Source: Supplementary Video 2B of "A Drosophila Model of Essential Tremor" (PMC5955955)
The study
The authors made transgenic Drosophila carrying a human potassium channel subunit, Kv9.2, either wild type (hKv9.2) or with the D379E change found in a family with a neurological disease. They test what each form does to behaviour, lifespan, sleep and the electrical activity of neurons.

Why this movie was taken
It belongs to the behavioural tests. Adult flies were anaesthetised with ether and watched for movement of the legs, wings and body. In the transgenic flies of this test, the subunit is expressed in all neurons (Elav-Gal4 driver). The view is ordinary colour video on a yellow background, with no fluorescent marker. Two round wells lie side by side with one fly in each. There are no labels, clock or scale bar. The paper does not say which genotype is in which well, whether one fly is a control, or how videos 2A and 2B differ. Frame interval is not given; about half of the frames are repeats.

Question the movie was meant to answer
Does each anaesthetised fly stay still or move, which body parts move if any, and do the two flies differ?

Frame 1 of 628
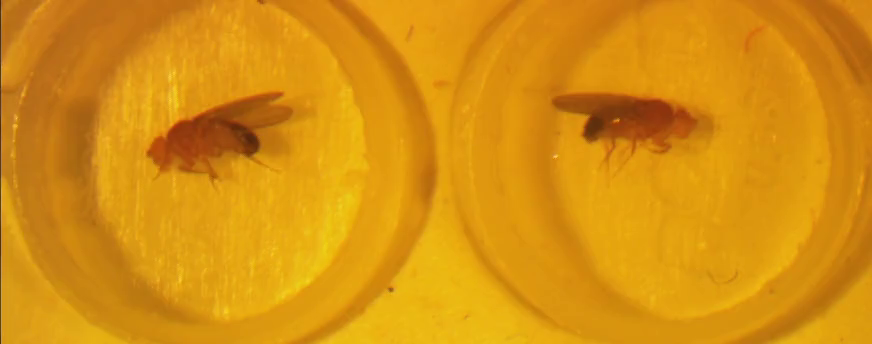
Two adult flies lie on their sides under ether, which has taken away the upright posture that an awake fly's nervous system actively maintains. Their legs hang partly flexed below the thorax and their wings extend back over the abdomen; the dark abdominal tips suggest both are males. Normally, motor neurons in the thoracic ganglia drive the leg and wing muscles, under control from the brain and sensory feedback. Ether suppresses much of that control, so movement that persists can expose neurons or motor terminals that fire too readily.

Voltage-gated potassium channels end each action potential and limit repetitive firing. In other work, flies lacking channels such as Shaker or Eag shake their legs under ether. Kv9.2 is a silent subunit: it forms no working channel alone, but in mammals it joins Kv2 subunits and changes their current. In flies the human protein probably acts through the Kv2 relative, Shab. The test asks whether expressing it in all neurons alters excitability enough to move the body.

Both flies are recumbent, but one frame cannot show whether they are still. The faint, doubled hind-leg outlines in the right-hand well could be overlapping legs or motion. Neither fly's genotype is known.

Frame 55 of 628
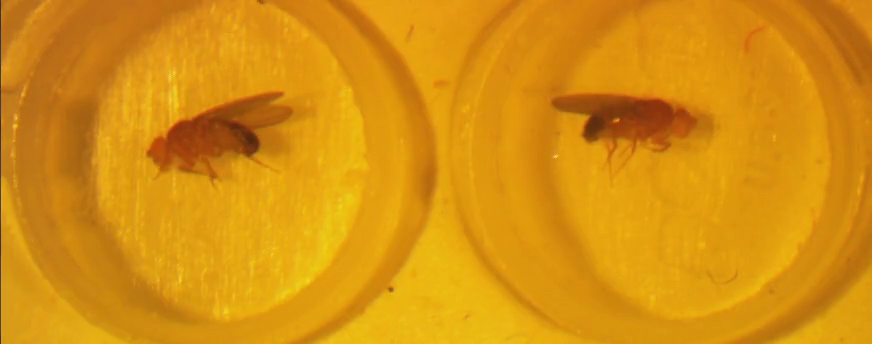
The right-hand fly makes small hind-leg movements while the rest of its body stays anaesthetised. Between about frames 11 and 21 the outer part of one hind leg shifts forward by about 4% of body length, and the abdominal tip shifts by less than 1%. The same leg then twitches by about 2% of body length near frames 25, 31 and 51, returning each time. The middle legs, head and thorax hold their places, so the whole fly is not being shifted. The forked outline keeps both branches throughout, so it is probably two overlapping hind legs, one of which is moving.

The left-hand fly holds its legs, wings and body essentially still, as expected when ether silences motor output. In its neighbour some hind-leg motor neurons or their terminals are probably still firing in brief bursts, perhaps because repolarisation is impaired. Lighter anaesthesia could do the same, and the genotypes remain unknown.

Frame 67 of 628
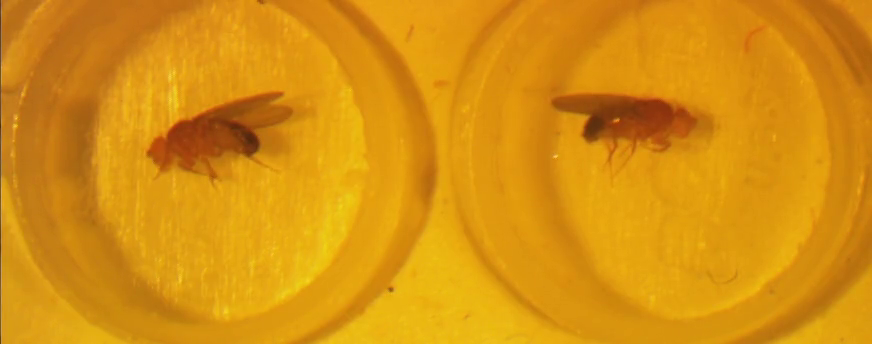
Both flies stay recumbent with no coordinated motor output: neither rights itself, steps or beats its wings. Each nevertheless moves one leg. In the right-hand fly the outer hind leg twitches again near frames 57 and 63, by about 2% of body length and six frames apart. Similar spacing of these and some earlier twitches suggests rhythmic bursts in a few hind-leg motor neurons, although the recording could distort the rhythm.

The left-hand fly is not completely still. In a single step at frame 67, a leg just behind its head, probably a front leg, draws the end nearest the head up toward the thorax, while its far end stays against the middle leg. The trailing hind leg and body do not move. A brief burst in a few leg motor neurons probably bent the leg at one joint without engaging the circuits that coordinate all six legs. The earlier contrast between a twitching fly and a still one is therefore one of degree, and nothing here separates a potassium-channel effect from uneven anaesthesia.

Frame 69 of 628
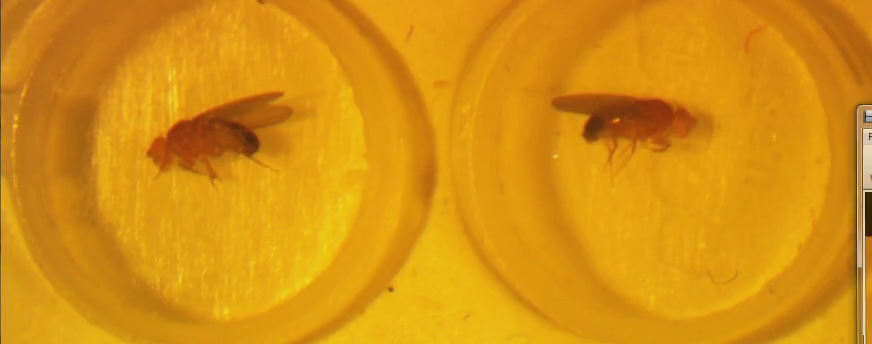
Neither fly makes a new movement over these two frames. Ether keeps both recumbent, the left-hand fly holds its probable front leg in the position it took at frame 67, and the right-hand fly's hind leg stays within the range of its small twitches. An interval this short says little about excitability, because motor neurons that fire in bursts also leave the legs still between bursts.

The only clear change is a software window appearing beside the right-hand well, which suggests the movie was recorded from a computer screen. Screen capture can repeat or blend frames, so the true rate of any leg shaking should not be read directly from frame counts.

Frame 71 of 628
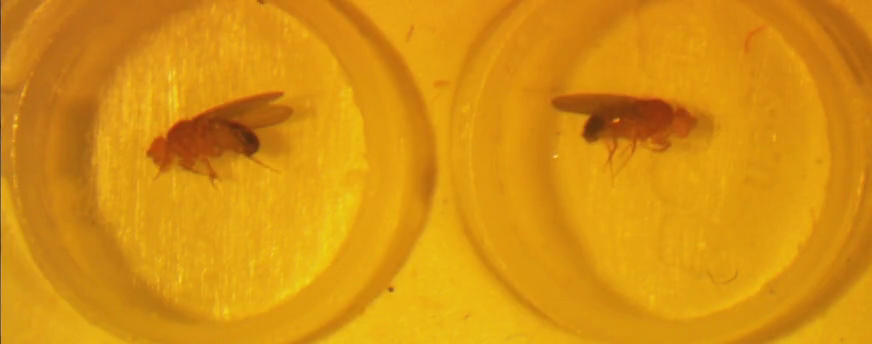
The left-hand fly's probable front leg draws in slightly further, so its inner end now lies about 3% of body length nearer the thorax than before the movement at frame 67. This looks like the end of the same contraction and not a new burst. The rest of both flies holds position, and the right-hand fly's hind leg shows at most a small excursion within its twitching range. Ether is still keeping the motor circuits from producing any posture or stepping.

The software window has gone again and both flies keep their body positions, so its brief appearance was a recording event and not a disturbance that could have stimulated them.

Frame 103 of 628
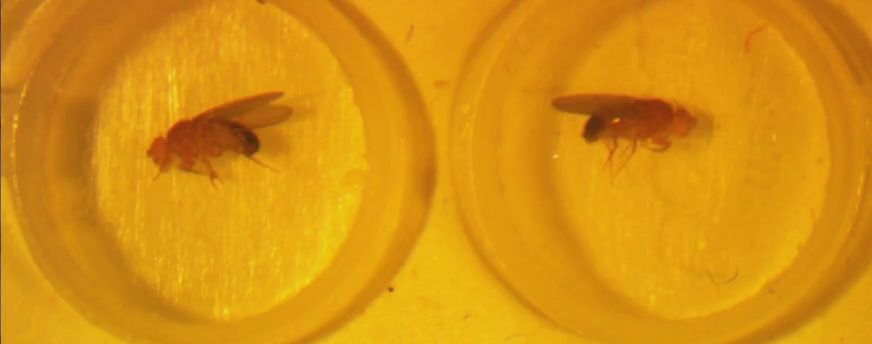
Ether still suppresses posture and stepping in both flies, but neither is motionless. The left-hand fly's probable front leg, drawn in around frame 67, stays bent until about frame 83 and then slides most of the way back by frame 103. A slow, smooth return like this fits muscle relaxing against passive joint forces after a brief burst of motor neuron firing.

The right-hand fly's hind leg keeps twitching, near frames 77, 83 and 91, by about 2% of body length. Its middle leg and abdomen stay still, so the movement is not passed on from the body. The fork persists because two hind legs overlap and only one visibly twitches. In other work, motor neurons of Eag mutants fire repetitively and the legs shake [PMC5358448]. These twitches are far smaller than vigorous shaking, but their fairly regular spacing, about six to eight frames, hints at repeated bursts in a few motor neurons. The flies differ in which leg moves and how often, and their unknown genotypes prevent any conclusion about wild-type or D379E Kv9.2.

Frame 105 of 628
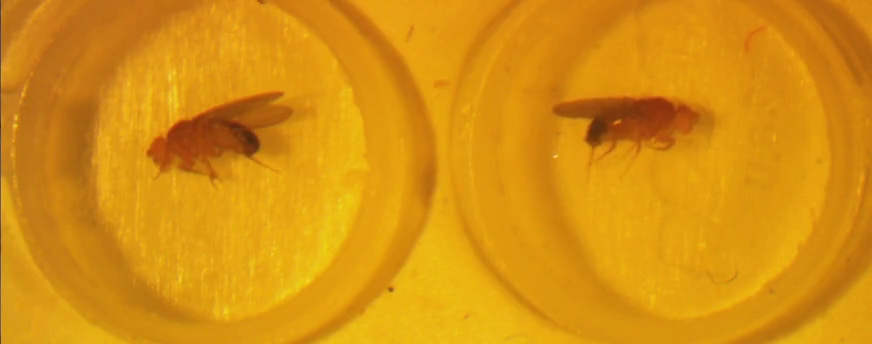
The right-hand fly makes an abrupt movement while still anaesthetised, far larger than its earlier twitches. Its hind legs swing back toward the abdominal tip, and the head end tips one way and the wing tip the other, so the body pivots by about five degrees. The wing turns with the body and does not beat. The left-hand fly and both wells stay put, which argues against a knock to the dish.

A burst of leg motor neuron firing probably contracted the hind-leg muscles, and the legs may have pushed the body round against the floor. The fly does not right itself, so this looks like spasmodic output and not coordinated recovery. The former fork has separated into two legs, confirming overlap.

The two flies now differ clearly. Impaired repolarisation could cause such bursts, but so could lighter anaesthesia. The new pose appears in one frame step, so its true speed, or a recording skip, cannot be judged.

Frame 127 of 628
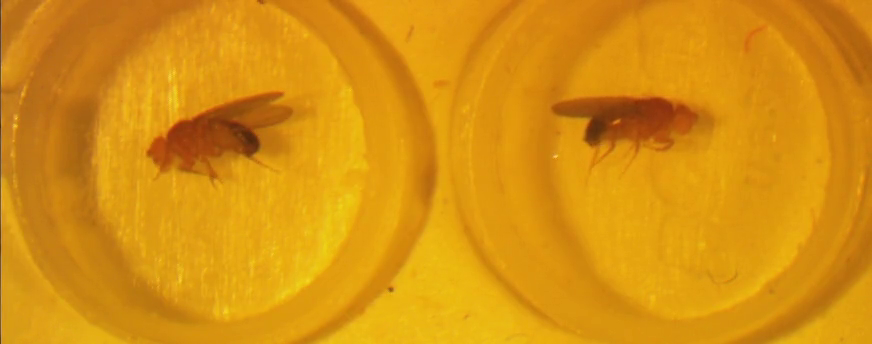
The right-hand fly's body rocks under ether after the big swing, then its hind legs move again. The wing, abdomen and thorax tip about one to two degrees further by frame 107, return by 109, tip again at 115 and return at 121. The hind feet stay almost in place, so leg or trunk muscles are probably pushing the body against feet that rest on the floor. By frame 127 the body swings part of the way back toward its old position, and the hind leg beneath the abdominal tip slants forward close to its neighbour, its far end shifting only slightly. The wing does not beat and the fly does not try to right itself.

This to-and-fro rocking points to repeated bursts of motor neuron firing, and makes a lone recording skip a poor explanation for the earlier jerk. Impaired repolarisation could allow such bursts, but lighter anaesthesia still could too. The left-hand fly makes no new jerk, so the two differ, with genotypes unknown.

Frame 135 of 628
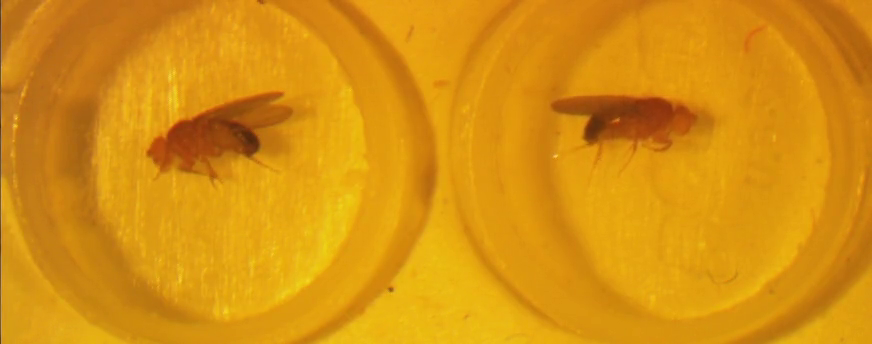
The right-hand fly moves its hind legs again under ether, and this movement is larger than the last. The legs first close together near frame 133. By frame 135 one points backward past the abdominal tip, while the other extends away from the body almost straight. Leg motor neurons probably fired in a burst that swung one leg back and extended the other, although which leg took which position is uncertain.

The body moves with them: wing tip, abdomen and middle leg all shift together and turn the fly by about one degree, further undoing the pivot seen at frame 105. The joints of the middle and front legs show no separate movement and the wing does not beat. The hind pair is therefore probably the driver, with the body pushed by it, which suggests local firing in the hind-leg segment of the thoracic ganglia or in its motor nerves and not a whole-body attempt to stand. The left-hand fly makes no jerk. Excess excitability and lighter anaesthesia both still fit, and genotypes are unknown.

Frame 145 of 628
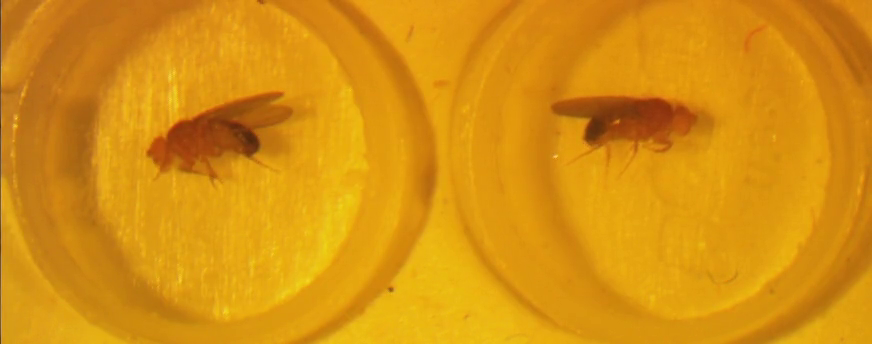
The right-hand fly's hind legs keep moving after the last burst, in small steps instead of one jerk. The leg pointing back past the abdominal tip slopes progressively further from the body line. The foot of the other hind leg sweeps forward by more than a tenth of body length between frames 135 and 145, and is still advancing at the end. In the step at frame 141 the body also tips about one degree, so the trunk is not fully still.

This probably reflects hind-leg muscles relaxing as motor neuron firing fades, with joint elasticity drawing both legs forward. The step at frame 141, where both legs and the body move together, could instead be a weaker burst. The middle and front legs are carried with the body and show no clear movement of their own, again pointing to the hind pair. The left-hand fly makes no comparable movement, so the difference between the flies persists without revealing its cause.

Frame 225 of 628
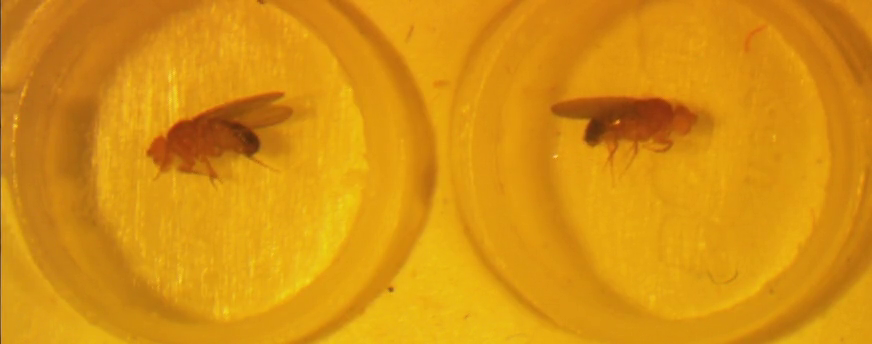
The right-hand fly draws its extended hind leg back in under ether, then goes largely quiet. The leg swings forward quickly at first and slows as it nears its neighbour, ending bent beside it by about frame 179 and recreating the forked outline. In denervated locust legs, a released leg also moves fast and then slows as it nears its resting angle [PMC3739007], and in Drosophila passive joint torques far exceed the weight of the leg [PMC12324252]. Passive forces therefore probably drive this return, although slow firing to flexor muscles could look the same.

During the return the other hind leg trembles: its outer part swings to and fro by several percent of body length, peaking about six frames apart near 159 and 165. The middle leg does not, so a few hind-leg motor neurons probably still fire in brief bursts. From frame 181 to 225 the trembling mostly stops, with only small isolated shifts. The output looks episodic, with twitching between the large movements. The left-hand fly shows no clear movement, still without separating channel effects from anaesthetic depth.

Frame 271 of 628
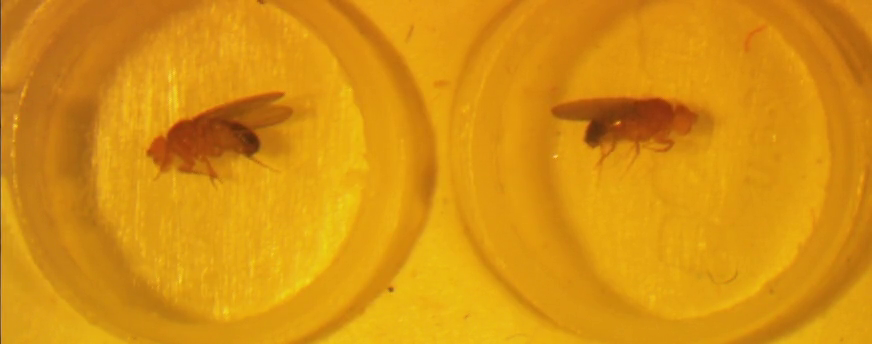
The right-hand fly's hind-leg activity builds up again under ether and ends in another large swing. After isolated small twitches near frames 231 and 243, the foot of one hind leg swings to and fro by about 4 to 5% of body length, with forward peaks at 255 and 261. Then, between frames 267 and 269, both lower legs swing back toward the abdominal tip by about 15% of body length and the fork closes up. The body tips about one degree at the same moment, the abdominal end moving toward the legs as it did at frame 105. The middle leg is still during the trembling and shifts only with the body at the swing.

Hind-leg motor neurons probably fired in repeated small bursts before a stronger one recruited both legs, which suggests a shared drive within the hind-leg segment, although one leg could have dragged the other. Trembling before the swing argues against a sudden release or slow passive slide. The left-hand fly remains still, but lighter anaesthesia still competes with a channel effect.

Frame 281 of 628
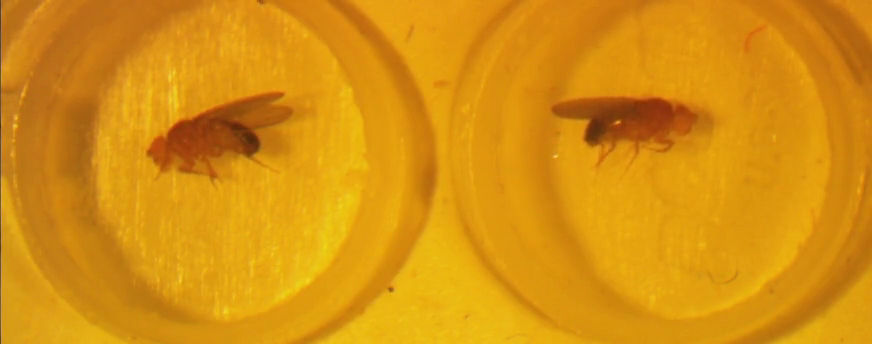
The right-hand fly continues its burst under ether and then reverses part of it. Both hind feet slide further back, by about 5% of body length, up to frame 277, and the body tips slightly further with them. At frame 281 the body swings back abruptly by about two degrees, wing, abdomen and middle leg moving together, while the hind feet stay nearly in place. The wing does not beat and the fly does not right itself.

The motor neurons driving the hind legs therefore probably kept firing for several frames after the first swing, pushing the body against feet that rested on the floor. The sudden return could be that drive switching off, so that the body springs back, or a separate burst in opposing muscles; the movie cannot tell them apart. The same tipping and return occurred after frame 105, so the two large movements share a pattern. The left-hand fly stays still, and a channel effect and lighter anaesthesia both remain possible.

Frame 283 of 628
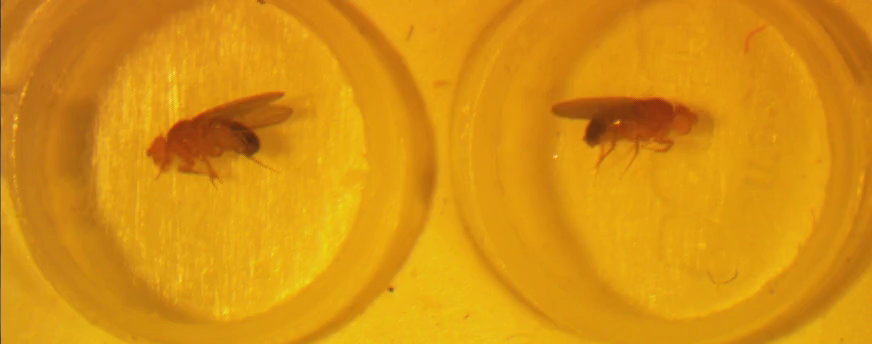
The right-hand fly holds the body position it regained at frame 281 and keeps both hind legs in their backward slant, so its motor neurons show no new output strong enough to move a joint. The middle and front legs, wing and thorax also keep their positions, and the left-hand fly stays motionless under ether. Over two frames this stillness cannot distinguish silent motor neurons from a pause between bursts or weak tonic firing, and it adds nothing on potassium-channel effects versus anaesthetic depth.

The outer parts of the right-hand fly's hind and middle legs look crisper without changing angle, probably because the video compression refreshed the image. Thin leg segments can fade and sharpen while the leg is still, so only changes in leg angle or position should count as motor activity.

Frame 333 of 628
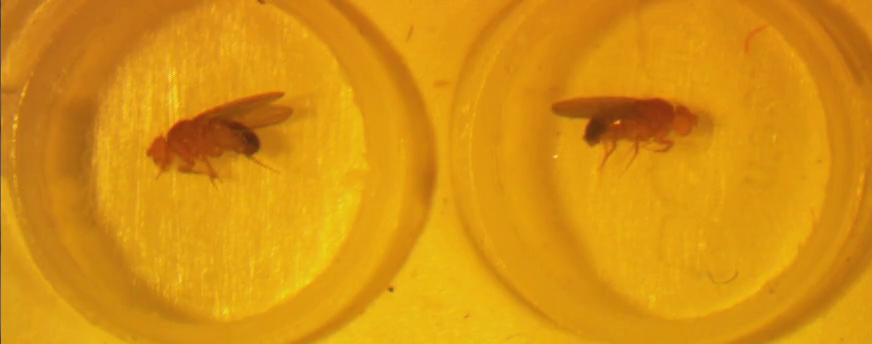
The right-hand fly shows no fresh burst under ether; its hind legs relax part of the way from the pose left by the last large movement. Both lower legs still slant back together, but their outer ends drift smoothly forward by about 5% of body length, reaching a steady position by about frame 307 and staying there through 333. The wing tip and abdomen settle by less than one degree over the same time. This decelerating drift fits muscle tension fading while joint elasticity draws the legs back, as after the earlier backward swing, but only about a quarter of the backward movement is undone. Friction with the floor or weak tonic firing could be holding the legs.

The middle leg's tip looks longer, but thin segments fade in this video, so I would not call that movement. The hind-leg trembling that preceded the last swing does not return, and the left-hand fly remains still. The lull again fits episodic firing over sustained shaking, without separating a channel effect from lighter anaesthesia.

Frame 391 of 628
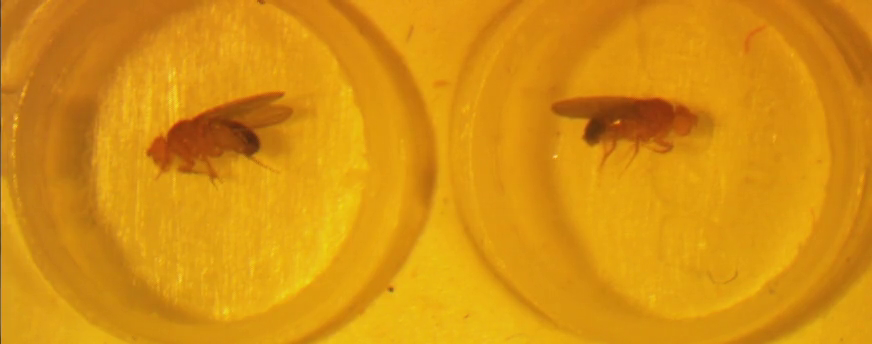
The right-hand fly's hind-leg motor neurons stay quiet, or too weakly active to move a joint clearly, while ether keeps both flies recumbent. Its two lower hind legs hold the same converged slant behind the abdomen, apart from flicker of about 1% of body length that I would not count as twitching. The slightly shorter-looking tips of the hind and middle legs fit fading of thin segments, and the left-hand fly shows no clear movement either.

The forward drift after the last large movement has not continued. The legs have probably settled where joint and muscle forces balance floor friction; weak tonic firing could hold them there too.

No large movement has appeared since frame 281, and the small rhythmic twitching seen in some earlier stretches is no longer clear. The activity therefore came in bouts: low-level twitching and jerks, a quieter spell, more twitching and jerks, and now a longer calm. Bouts of motor neuron firing fit this better than a constant rhythm, though ether depth could have changed.

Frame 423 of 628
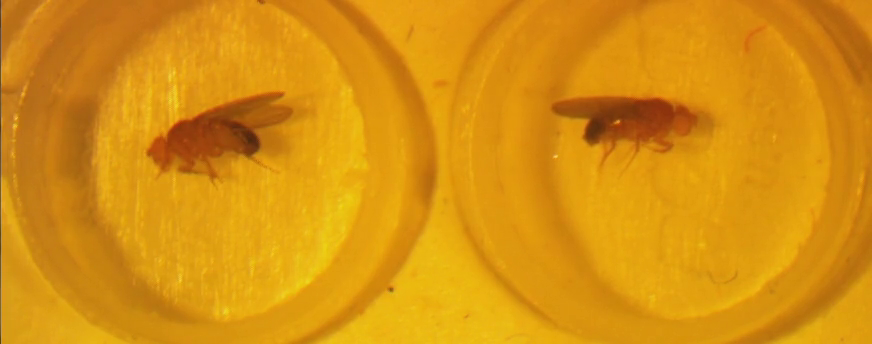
Both flies stay quiet under ether, and neither shows motor output strong enough to move a joint. The right-hand fly keeps its hind legs in the same backward slant. Their outer ends and the middle leg's tip look a little longer by the end, but no leg angle changes, so this fits thin segments sharpening in the video. The left-hand fly's head, legs and wings also hold still.

The calm since about frame 281 is now clearly longer than any earlier pause in the right-hand fly. The hind-leg motor neurons are therefore probably firing rarely or too weakly to show. Deepening anaesthesia or fatigue could contribute, but the steady view offers no way to tell. This weakens any comparison with vigorous, sustained shaking. The difference between the flies rests on the earlier hind-leg twitching and jerks, not on what either fly is doing now.

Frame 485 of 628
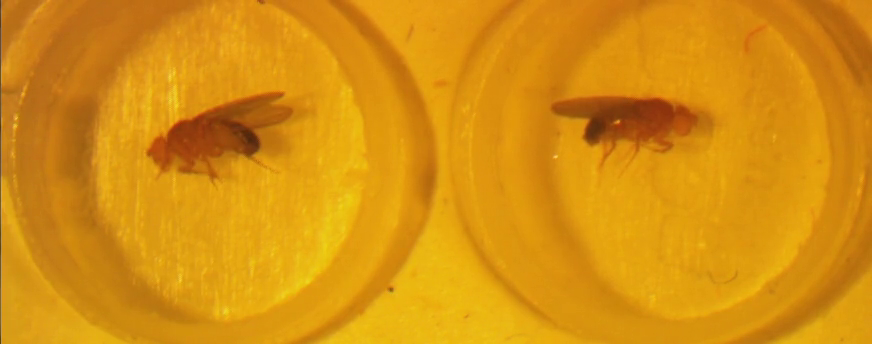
Neither fly produces visible motor output over this interval, so ether continues to hold both recumbent, with no righting, stepping or wing beating. The right-hand fly's two hind legs keep their backward slant. The outlines of the lower legs differ slightly by the end, and the far ends of the hind and middle legs fade and reappear, but no joint angle clearly changes, so I would not count a movement. The left-hand fly also keeps its pose.

The calm since about frame 281 now spans more than 200 frames, longer than the stretch that held all the large movements. Such a one-sided distribution hints that hind-leg motor firing has declined and is not simply sporadic, perhaps because ether is acting more deeply or some early disturbance has worn off. Lightening anaesthesia should instead bring more movement with time, so steady recovery from ether is a less likely explanation, though uneven depth between the flies remains possible.

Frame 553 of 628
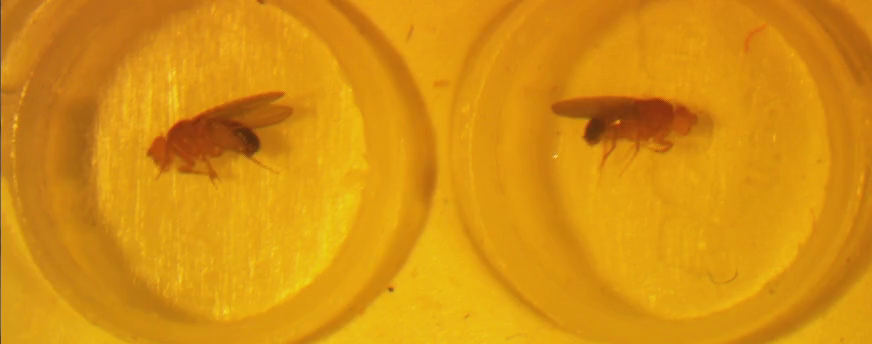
Ether keeps both flies immobile, and neither produces clear motor output. The right-hand fly's hind legs stay slanted back beneath the abdomen; their tips and the middle leg's tip sharpen by the end without a clear change of angle, as expected when the video refreshes. Its wing, thorax and front legs hold still, as does the left-hand fly.

The right-hand fly's hind-leg motor neurons have now gone about 270 frames without a visible burst, roughly half the movie so far. This adds some support for a decline in firing, probably from deeper ether action or the fading of an early trigger. The bouts of movement are few, however, so irregular firing at a low rate could still leave such a gap. A lasting channel defect could make bursts more likely without making them continuous, so this silence does not exclude one.

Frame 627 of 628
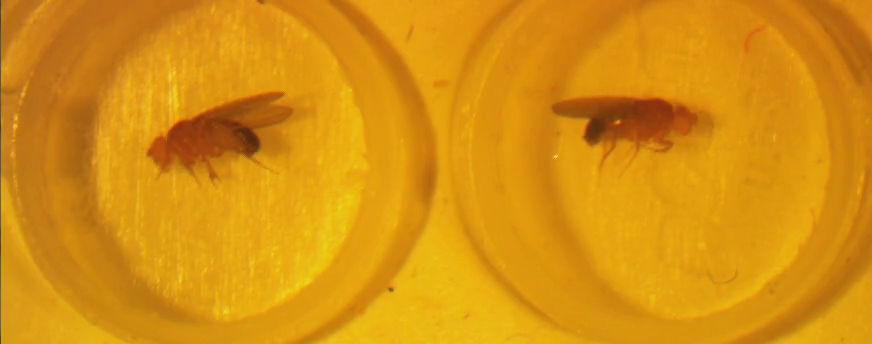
The left-hand fly moves a leg under ether while its neighbour stays quiet, reversing the earlier contrast. It is the leg just behind the head, probably a front leg, that also moved at frame 67. At frame 559 its foot end, until then lying against the middle leg, bends slightly outward. Between frames 579 and 581 the outer part swings about 40 degrees away from the body and the joint nearest the head draws in toward the thorax; the leg stays extended, with slight drift, to the end. The head, thorax, wing and trailing hind leg keep their places, so the body was not pushed or righted.

A brief burst of leg motor neurons probably moved the leg. The first shift suggests the foot slipped off the middle leg, so passive release of stored tension could have supplied part of the swing. The right-hand fly's hind legs show no clear movement, extending its calm.

The right-hand fly moved far more often, but sporadic leg movement is not unique to it. With genotypes and anaesthetic depth unknown, neither fly's movement can be assigned to Kv9.2.

